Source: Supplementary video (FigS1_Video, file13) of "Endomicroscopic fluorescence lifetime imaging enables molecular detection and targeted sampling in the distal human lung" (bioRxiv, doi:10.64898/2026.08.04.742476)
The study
The authors pass a thin catheter (1.9 mm) containing an imaging fibre and a working channel through a bronchoscope into ventilated ex vivo human lungs. They test imaging, delivery of fluorescent probes for bacteria or activated neutrophils, and sampling.

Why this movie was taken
It is a KronoScan recording dated 2024-02-08. The label reads "EVLP" and "LLL" (probably left lower lobe). Which lung site, and whether probe or bacteria were given, is not stated. Left panel: green intensity (the green band is probably 498–565 nm), from tissue autofluorescence and any green probe; its colour scale changes between frames, so read the numbers. Right panel: fluorescence lifetime, 1.0 (blue) to 3.5 (red), in ns. The uneven round outline is the fibre bundle. About 3 frames per second is stated for the system; printed frame numbers run from 35 to 94. Scale bar 100 µm.

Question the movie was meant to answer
What do fluorescence intensity and lifetime look like at this lung site, and do they change during the recording?

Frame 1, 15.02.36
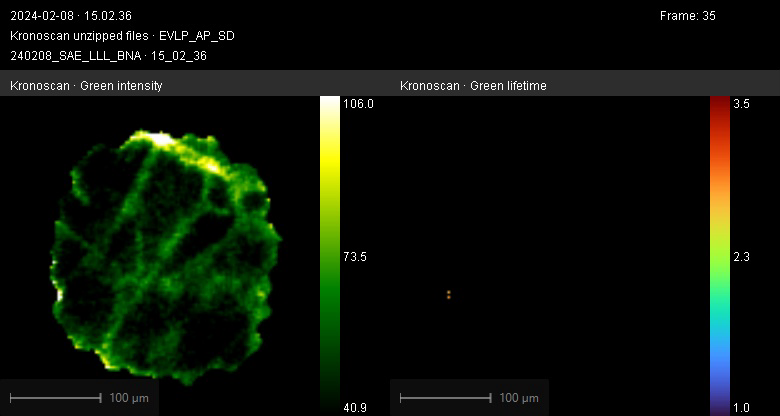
The lung tissue at the catheter tip shows an open lattice of strands that cross and branch around dark gaps tens of micrometres wide, probably elastic-fibre-rich walls around air spaces in the distal lung. In human lung generally, elastin, with some collagen, dominates autofluorescence in this band. Elastin fibres ring the alveolar mouths and run through the septa, stretching as air enters and recoiling to expel it, while air and thin epithelium emit little. Straight strands could mean fibres under tension, but one frame cannot show that, and longitudinal elastic bundles in a small airway wall remain possible.

The experiment asks whether this matrix has a characteristic lifetime, and whether that or its brightness shifts as the lung moves or as a probe, bacteria or activated neutrophils contribute. Lifetime depends on the fluorophore and its surroundings rather than its amount, so it could help separate them from elastin.

For now the tissue is dim (scale 40.9–106), brightest along a thick band at one margin, although the fibre bundle's edge may exaggerate that. No discrete cell-like or bacterium-like spots stand out. Only two pixels return a lifetime, near 2.8 ns, probably because too few photons were collected elsewhere, so the matrix's lifetime is still unknown.

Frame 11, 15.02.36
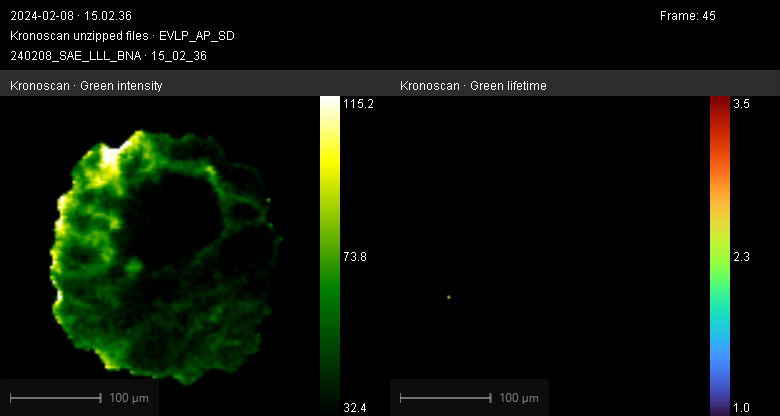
The lung has slid or inflated against the catheter tip, bringing a different stretch of tissue into view rather than remodelling its matrix. The strand lattice holds at first, smears at frame 40, and one frame later is replaced by a rounded space about 100 µm across, bounded by a thin, branching wall. This supports distal air space, probably an alveolus or its mouth ringed by elastin. In about 0.3 s at the stated rate, ventilation or catheter movement could do this; fibre synthesis or breakdown could not.

Brighter, scalloped tissue along one side is probably folded or compressed septa packing more elastin together. A roughly 15 µm spot stays on the rim from frame 41; it could be a septal tip seen end-on or an autofluorescent macrophage. Faint strands return below the space by frame 45, so contact is still shifting.

One lifetime pixel at the fibre's edge stays put although the tissue beneath changed, so the earlier 2.8 ns reading probably came from the fibre or detector. The brightest folded tissue now gives brief readings of its own, about 2.4–2.8 ns at frames 41, 42 and 44. That is a first hint of the matrix's lifetime, and it suits the 2–3 ns reported for human lung background in a related system [PMC6363193], but only a few pixels carry it.

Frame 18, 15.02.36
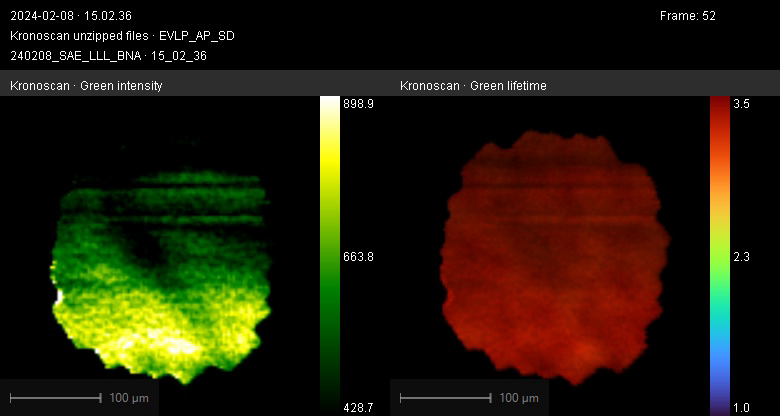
The air space has most likely been flooded by a fluorescent liquid, such as a probe bolus from the catheter's working channel. Through frame 49 its wall and the roughly 15 µm spot glide together, so the spot belongs to tissue; by frame 50 a larger dark space with a septal wall lies at the tip. In frame 51 emission jumps partway down the scan, with the wall still faintly visible, and by frame 52 the scale reaches 429–899, up from 34–78.

Elastin or cell metabolism could not brighten tenfold in under a second. The bands probably record fluid, and perhaps bubbles, surging past as the image is scanned line by line.

The lifetime now fills the field at about 3.2–3.4 ns despite uneven brightness, suggesting one dominant emitter. It is clearly longer than the brightest tissue, which gave about 2.5 ns at frames 46 and 47. Stray light could mimic this flat signal, and flooding alone does not show binding to bacteria or neutrophil activation.

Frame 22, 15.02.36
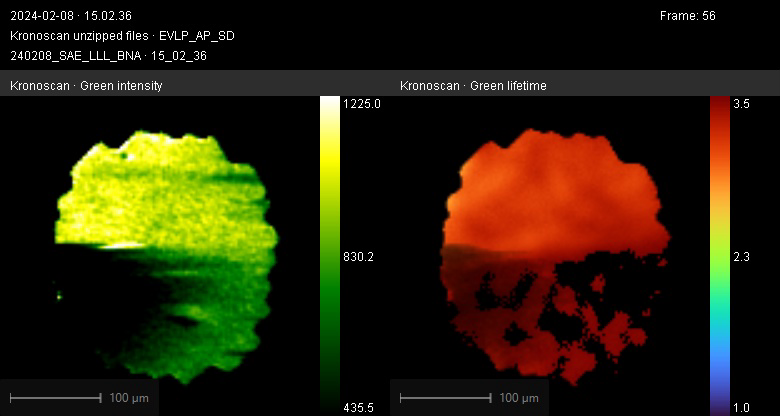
The liquid over the airspace is probably surging and draining in pulses, as air, fluid and tissue alternate at the catheter tip. The signal does not rise steadily: it falls back at frame 53, then surges partway down the scan at 54 in a brief band that lifts the scale top to 1,923 before dropping again. At 55 a dim zone with faint irregular patches, perhaps tissue partly cleared of fluid, borders sharply on a bright one. At 56 the order reverses, as expected if one pulse arrived midway through frame 55 and passed midway through 56, about 0.35 s at the stated rate. Such swings suit moving fluid, not cells taking up or activating a probe.

The bright liquid at 54 and 55 reads about 3.3–3.5 ns, but the similarly bright zone at 56 about 3.0–3.1 ns. Brightness alone therefore does not set the lifetime. The same part of the field read about 2.9–3.0 ns while dim at 54 and 55, so that tissue-like value may have been carried over if the lifetime map blends neighbouring frames; a different fluid mixture remains possible. Gaps within bright regions may be values beyond 3.5 ns or rejected fits.

A spot of roughly 10 µm at 53 could be a cell or particle, but it does not persist.

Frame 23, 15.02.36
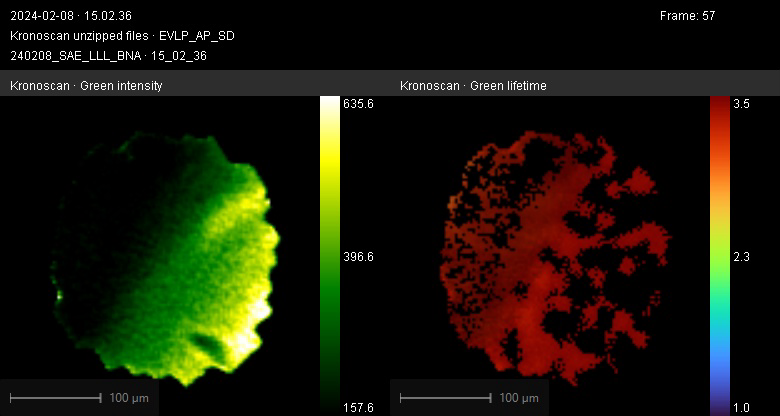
The surge has passed, probably leaving a thinner, uneven layer of fluorescent liquid over the airspace. The top of the scale falls from 1225 to 636, and the abrupt mid-scan border gives way to a smooth gradient, as if flow had slowed. The darkest side need not be empty: the scale starts near 158, above the whole pre-flood range, and many pixels there still return lifetimes. Residual fluid or scattered glow could explain this.

A dark, elongated gap roughly 40 µm long lies near the brighter margin. It resembles the one in frame 56, displaced about 35 µm, so it may be a small bubble or a non-fluorescent clump drifting in the fluid; a tissue fold remains possible. No alveolar wall is recognisable.

The 3.0 ns patch has gone with the surge, and remaining readings are about 3.2–3.5 ns. Gaps persist in the brightest area, so photon shortage cannot explain them. Detector distortion at peak brightness is an unlikely cause of frame 56's shorter reading, because equally bright or brighter liquid at frames 54 and 55 kept about 3.4 ns. A value carried over from the earlier dim tissue, or a different fluid mixture, fits better.

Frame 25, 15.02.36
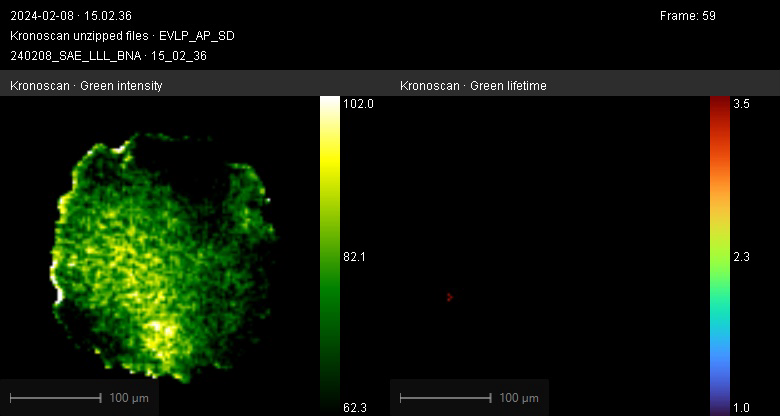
The fluorescent liquid has now almost left the airspace at the catheter tip, probably drained, diluted or pushed aside by moving air; withdrawal of the tip could look the same. It first retreats toward one margin at frame 58, then leaves only a weak, diffuse glow. The top of the scale drops from 636 to 314 to 102, back within the pre-flood range, in about 0.7 s at the stated rate. Such a fast, one-sided loss argues against gradual bleaching or cellular clearance.

No alveolar wall has returned, so the broad glow may be residual film or out-of-focus tissue. No cell- or bacterium-sized bright spots stand out, so this site shows no clear retained probe, though one dim frame cannot exclude it.

As the liquid thinned, its remaining bright edge still read about 3.3–3.5 ns, which suits the same emitter in smaller amount. At frame 59 only the fixed edge pixels give a lifetime, so the tissue's own value remains unmeasured.

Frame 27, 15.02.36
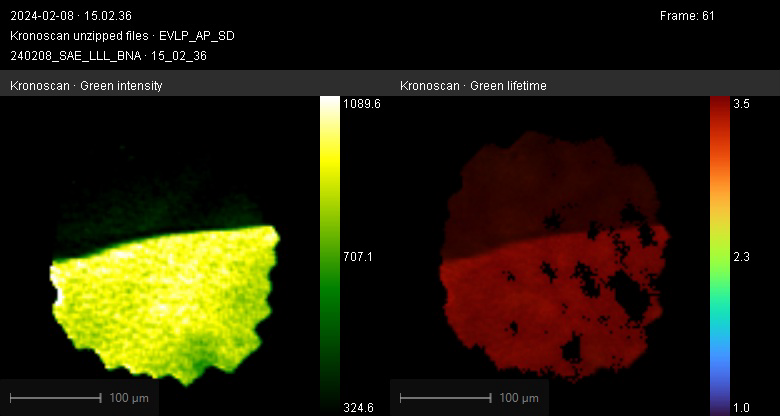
Fluorescent liquid is surging back over the airspace, so the clearance at frame 59 was only a pause between pulses. At frame 60 the glow climbs steadily from the start of the scan to its end (95–185), and at frame 61 most of the field jumps (top 1090), within about 0.7 s. The glow may gather at the margin where the residual signal was strongest, but because later lines are scanned later, liquid approaching the whole tip would look much the same. Liquid pushed to and fro by ventilation, or a second squirt from the catheter, could do this; probe activation by cells could hardly reverse and repeat so fast.

The bright region's border is slightly curved and edged by a thin dark line. It may be an air–liquid meniscus, or a front arriving mid-scan. Ahead of it, even the dim zone appears brighter than frame 60's peak, suggesting a thin film or scattered glow.

Both zones give long lifetimes, about 3.3–3.5 ns, supporting the same emitter returning. The dim zone's darker shade probably reflects intensity weighting, not a different lifetime. No septa or discrete cells are visible, so tissue uptake remains untested.

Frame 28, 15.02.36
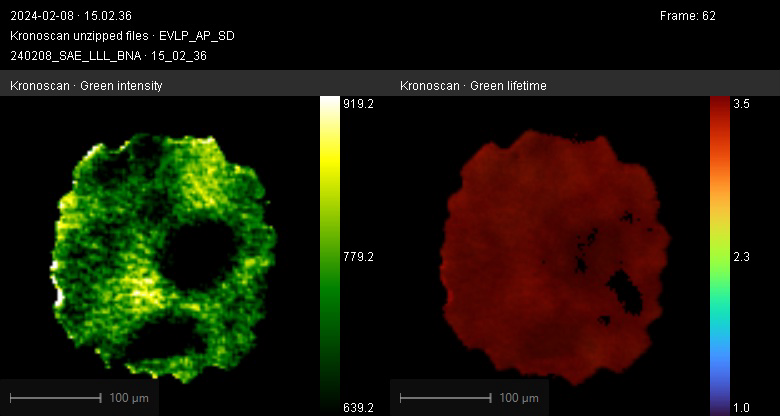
The fluorescent liquid has now spread across the whole field, probably trapping air as rounded pockets. The zone that was dim at frame 61 has brightened, while the flooded side has dimmed (scale top 1090 to 919), as if the pulse were spreading out.

Two dark areas interrupt the liquid: a nearly round one about 80 µm across and a flatter one about 90 by 45 µm. Surface tension would round off air bubbles this way. Air-filled alveoli surrounded by liquid are also possible, since the size suits human alveoli when partly inflated, but the broad, patchy band between the areas shows no clear septum. The scale starts at 639, so black here need not mean no signal; liquid above or below the pockets may still glow.

Lifetime stays near 3.3–3.5 ns across both pockets and their surroundings, so they change the amount of emitter rather than its type. The largest lifetime gap holds its position from frame 61 despite the new pattern, so it probably belongs to the fibre or the fitting, not to fluid chemistry.

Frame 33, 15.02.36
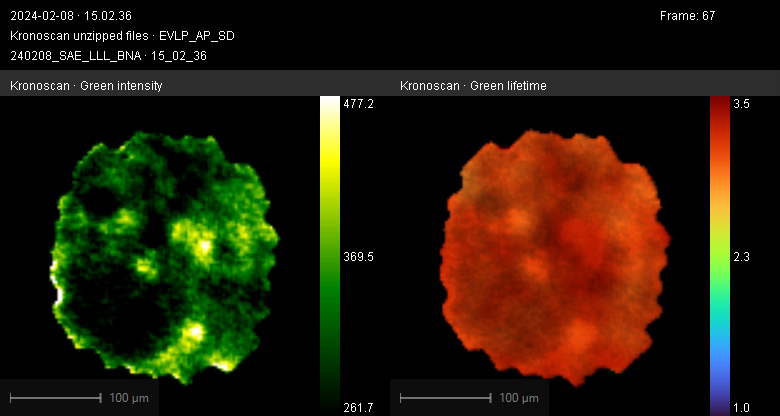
The fluorescent liquid is thinning or being diluted, and structured tissue is probably showing through it again. The signal drops fastest at first, then slowly (scale top 919 to 603 in two frames, then to 477). Frame 62's pockets vanish or shift by the next frame, which favours moving air bubbles over fixed alveoli. From frame 65 patches of about 20–45 µm drift only slightly, while the dark space beside them, over 100 µm across and perhaps an alveolus, spreads toward one margin by frame 66 as a fainter band there fades, and then holds.

Lifetime falls step by step with brightness, from about 3.4 to 3.0–3.2 ns. Low brightness alone cannot explain this, since the fading liquid at frame 58 kept its long value, so a shorter-lived emitter is probably contributing more as the liquid thins. Elastin-rich septa are plausible, although the tissue averaged only about 40–50 before flooding, against about 310 here. Probe bound to tissue, or septa pressed closer to the tip, could add to it. Several patches read near 2.9–3.0 ns, but the brightest stays longer, so the patches may differ in nature: folded septa, macrophages or trapped probe.

The lifetime gap closes as values fall, so fluid lifetimes beyond 3.5 ns probably contributed to it after all.

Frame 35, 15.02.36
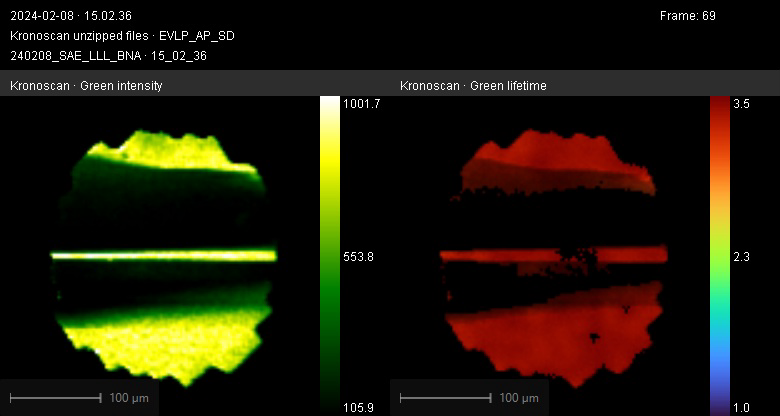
Fluorescent liquid and air are surging past the catheter tip again, ending the short lull in which tissue was showing through. At frame 68 the alveolus-like space is still in place, and a thin strand joins two bright patches along its border, with a smaller dark space of about 40 µm beyond. That strengthens the reading of a septum between airspaces.

At frame 69 bright liquid alternates with dark bands (scale 106–1002, from 244–467). The dark bands fall below the earlier background, so even the residual film was probably displaced, most simply by passing air bubbles. The full-width line may be a thin liquid layer between two bubbles, crossing within about 10 ms if lines are scanned in sequence; a catheter squirt or suction remains possible.

Bright liquid returns to about 3.3–3.5 ns, matching earlier pulses. Some patches at frame 68 still read near 3.0 ns, but that frame's lifetime map also carries longer-lived bands exactly where bright liquid arrives at frame 69, although its brightness shows none. The map therefore probably blends neighbouring frames, and the lengthening at 68 need not mean that liquid had already returned.

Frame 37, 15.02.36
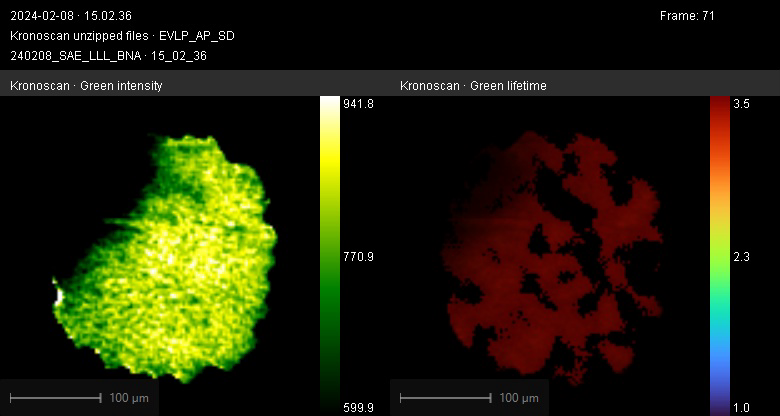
Fluorescent liquid has refilled the airspace, displacing most of the air that was probably rushing past the tip. The lowest signal climbs from 106 to 553 at frame 70 and 600 at frame 71, so even the darkest tissue area now lies under glowing fluid. At frame 70 a wedge-shaped dark gap remains, probably the last bubble or air–liquid front. It is gone one frame later and the peak settles from 1189 to 942, as if the liquid were spreading and slowing.

A dimmer zone over 100 µm long persists along one side, but its outline changes and its edge is ragged; thinner fluid or a moving bubble fits better than an alveolar wall. Faint oblique streaks at frame 70 do not last, suggesting flow.

Lifetime returns to about 3.4–3.5 ns, again masking the shorter tissue-like values. Gaps enlarge over similar places, consistent with values crossing 3.5 ns plus fixed differences between fibre cores. The bright marginal spot stays at the fibre's edge, so it is probably not a cell.

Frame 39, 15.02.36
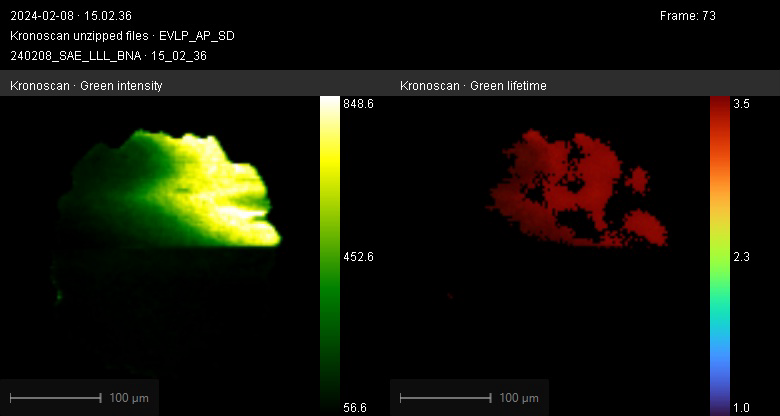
The fluorescent liquid fills the airspace completely, then is swept away within a single scan, probably by an air bubble or front. At frame 72 it reaches its most even cover of this pulse (scale 696–994), and the ragged dim zone along one side shrinks. That supports thinning fluid there rather than a fixed wall.

At frame 73 the liquid is already pulling toward the opposite margin as a tapering wedge, notched by short dark streaks that may be small bubbles passing. Partway down the scan it then vanishes across the full width, within a few lines, or roughly 10 ms if lines are scanned in sequence. A meniscus snapping past the tip fits best, though brief loss of excitation light or of contact could look alike. The scale floor falls to 57, back within the pre-flood range, so little film seems to remain.

The wedge still reads about 3.3–3.4 ns, consistent with the same emitter. The cleared part shows no septa or cell-sized spots and returns almost no lifetime, so neither tissue lifetime nor retained probe can be judged.

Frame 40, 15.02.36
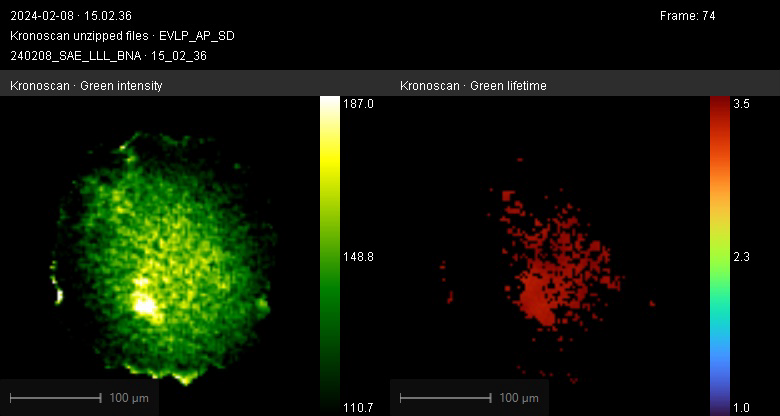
The airspace is largely clear of the liquid pulse, but a thin fluorescent film or out-of-focus glow probably still covers the tip. The peak drops from 849 to 187, yet the floor rises from 57 to 111, more than twice the dim pre-flood background, so some liquid has probably crept back since frame 73 cleared.

A compact body about 25–35 µm across, with a smaller satellite beside it, now stands out within this glow. It may be a clinging droplet, probe-stained mucus, a folded septum or clustered macrophages; one alveolar macrophage would usually be smaller. It was not in view at frame 73, when the same place was only about a third as bright, so it has drifted in, lit up with the film, or come into contact as the tip or lung moved.

The body reads about 3.3 ns, near or slightly below the surrounding film and longer than the 2.4–3.0 ns of earlier tissue-like places. That favours liquid or retained probe over bare elastin, though film glow and liquid from neighbouring frames may mix in. Whether it persists will help separate attached material from a passing droplet.

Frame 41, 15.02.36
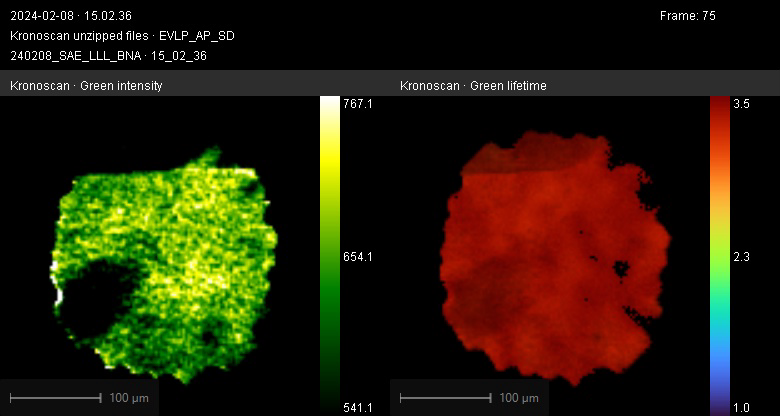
Fluorescent liquid has surged back over the airspace within one frame, so the clearing at frames 73–74 was another pause between pulses. The scale rises from 111–187 to 541–767, and a dim strip at the start of the scan ends at an edge that is flat, then curves at one side. The front probably arrived mid-scan, as at frame 61, with its meniscus giving the curve.

A rounded dark area about 90 µm across interrupts the liquid at one margin. It is probably a trapped air bubble, though an air-filled alveolus is possible. Its lifetime stays close to that of its surroundings, about 3.3–3.4 ns, so mainly the amount of emitter differs, with liquid or scattered glow still contributing there.

The compact body from frame 74 lay near this area's inner edge, but its signal would be swamped on this scale, so its disappearance does not show that it detached. Retained probe remains untested.

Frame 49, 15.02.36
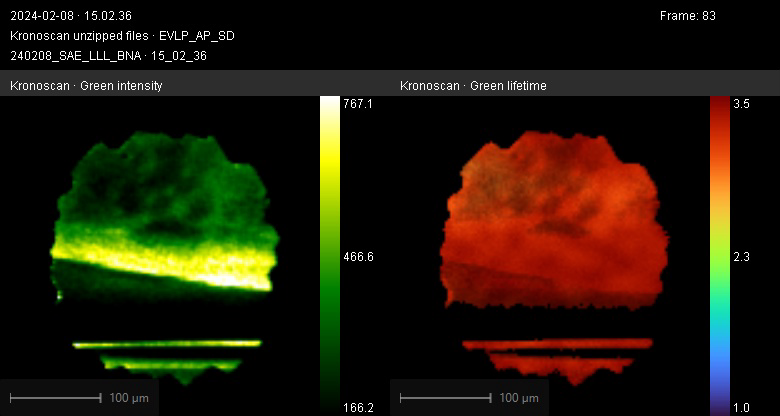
The liquid thins for about 2 s at the stated rate, uncovering the airspace again before another surge of liquid and air arrives. The rounded pocket at frame 75 is gone by 76, as expected of a moving bubble. The signal falls quickly to frame 78, then slowly (top 767 to 475 to 408). An oval space about 75 by 95 µm then holds its place through frame 82, ringed by patches. It resembles the space at frames 65–68, so it is probably an alveolus, perhaps the same one.

A patch about 25 µm across beside it keeps its position from frame 78, favouring attached material over a drifting droplet. It reads slightly longer than the marginal tissue (about 3.2 against 3.0 ns), which could mean trapped probe, a macrophage or overlying film.

At frame 83 faint tissue survives early in the scan, then bright liquid cuts off at an oblique edge and thin liquid lines follow, probably films between bubbles. Liquid again reads about 3.3–3.4 ns.

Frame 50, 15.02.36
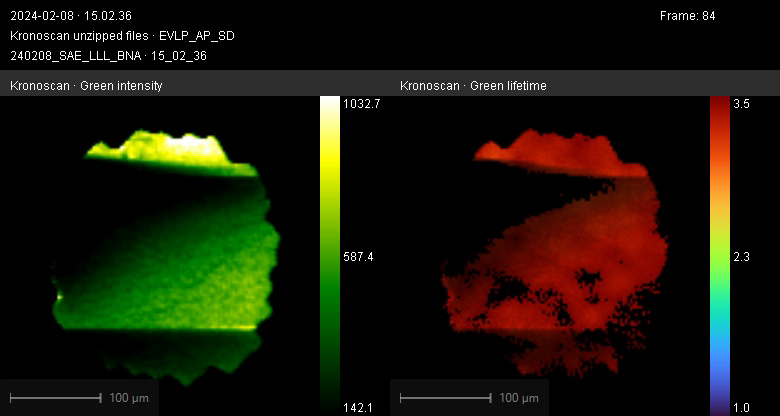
Liquid and air are still alternating at the catheter tip, and the liquid seems to return more slowly than it leaves. Bright liquid early in the scan cuts off at an oblique edge. Signal then builds smoothly from one side before vanishing at a flat, bright-rimmed edge late in the scan. Frame 83 showed a similar rise and sharp loss. Liquid may thicken gradually behind each bubble until the next meniscus sweeps it aside, although a tilted, thinning film in place could also produce the gradient.

The floor (142) stays above the pre-flood peaks, so some film or scattered glow probably remains even where the tip looks dark.

The brightest liquid reads about 3.3–3.4 ns, while the dimmer, refilling liquid reads 3.4–3.5 ns with gaps that may be values above 3.5. High signal alone does not shorten the reading, because similarly bright liquid at frame 70 gave about 3.4–3.5 ns. The bright zone lies where tissue-like values were still showing at frame 83, so a lifetime map blending neighbouring frames could explain the small difference without a different emitter. The alveolus and its 25 µm patch are hidden, leaving probe retention untested.

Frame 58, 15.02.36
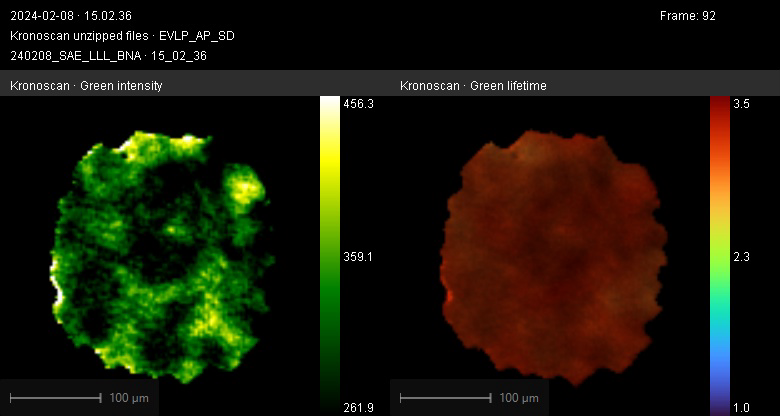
The liquid leaves the airspace for about 1 s, exposing tissue, and then floods back and thins over the same kind of patchy wall as before. At frame 85 it clears partway down the scan, and at frames 86–88 the scale lies within 69–147. An elongated body with a core of about 20–25 µm, not visible at 85, appears at 86 and holds its place for all three frames, so it is probably attached and came into contact as the liquid left: a folded septum, a macrophage or trapped mucus.

Its core reads about 2.6 ns at 86 and 87, much shorter than the liquid and close to the 2.4–2.8 ns of the brightest tissue before flooding, so elastin or other autofluorescence probably contributes more than probe. The rise to about 2.9 ns at 88 may come from the liquid that returns there by 89, if neighbouring frames are blended. The body lies about 95 µm from the one seen at frame 74, so the two need not be the same structure.

Liquid returns mid-scan at frame 89 (top 661), then thins to 456. Patches bordering dark spaces rearrange between frames 91 and 92, so the tissue is probably sliding or fluid is still moving. Lifetime settles at about 3.1–3.3 ns, shortest in marginal tissue, suggesting liquid mixed with shorter-lived autofluorescence or bound probe.

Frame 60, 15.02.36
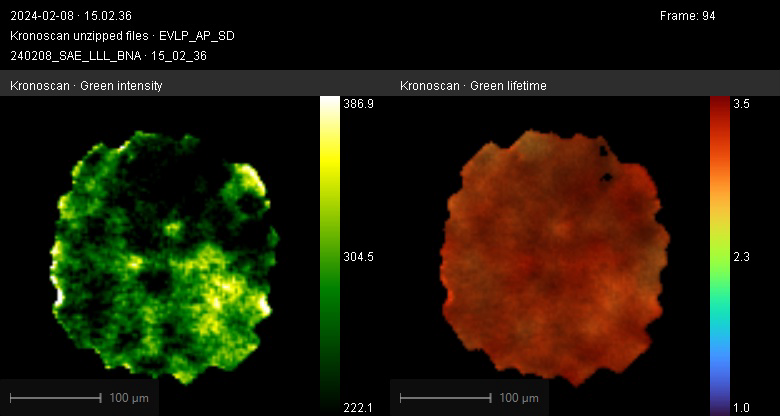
The fluorescent liquid over the airspace is still slowly thinning or mixing away, with no new surge before the recording ends. Peak and floor fall together by about 15% (456 to 387, 262 to 222), the slow phase that followed earlier pulses.

The tissue beneath, or the film on it, is still shifting. A marginal band fades by frame 93, and a dark space about 30 µm wide opens among the patches and moves roughly 10 µm by frame 94. It could be a small airspace between septa or a trapped bubble. A spot of about 15–20 µm beyond it barely moves; it could be a macrophage or septal tip, but holding still while its neighbours shift also suits debris or uneven cores on the fibre.

Lifetime stays near 3.1–3.2 ns, shorter in some marginal tissue, consistent with liquid mixed with autofluorescence. Across the movie, the large intensity and lifetime changes mainly follow liquid and air; neither bacterial labelling nor neutrophil activation is shown.

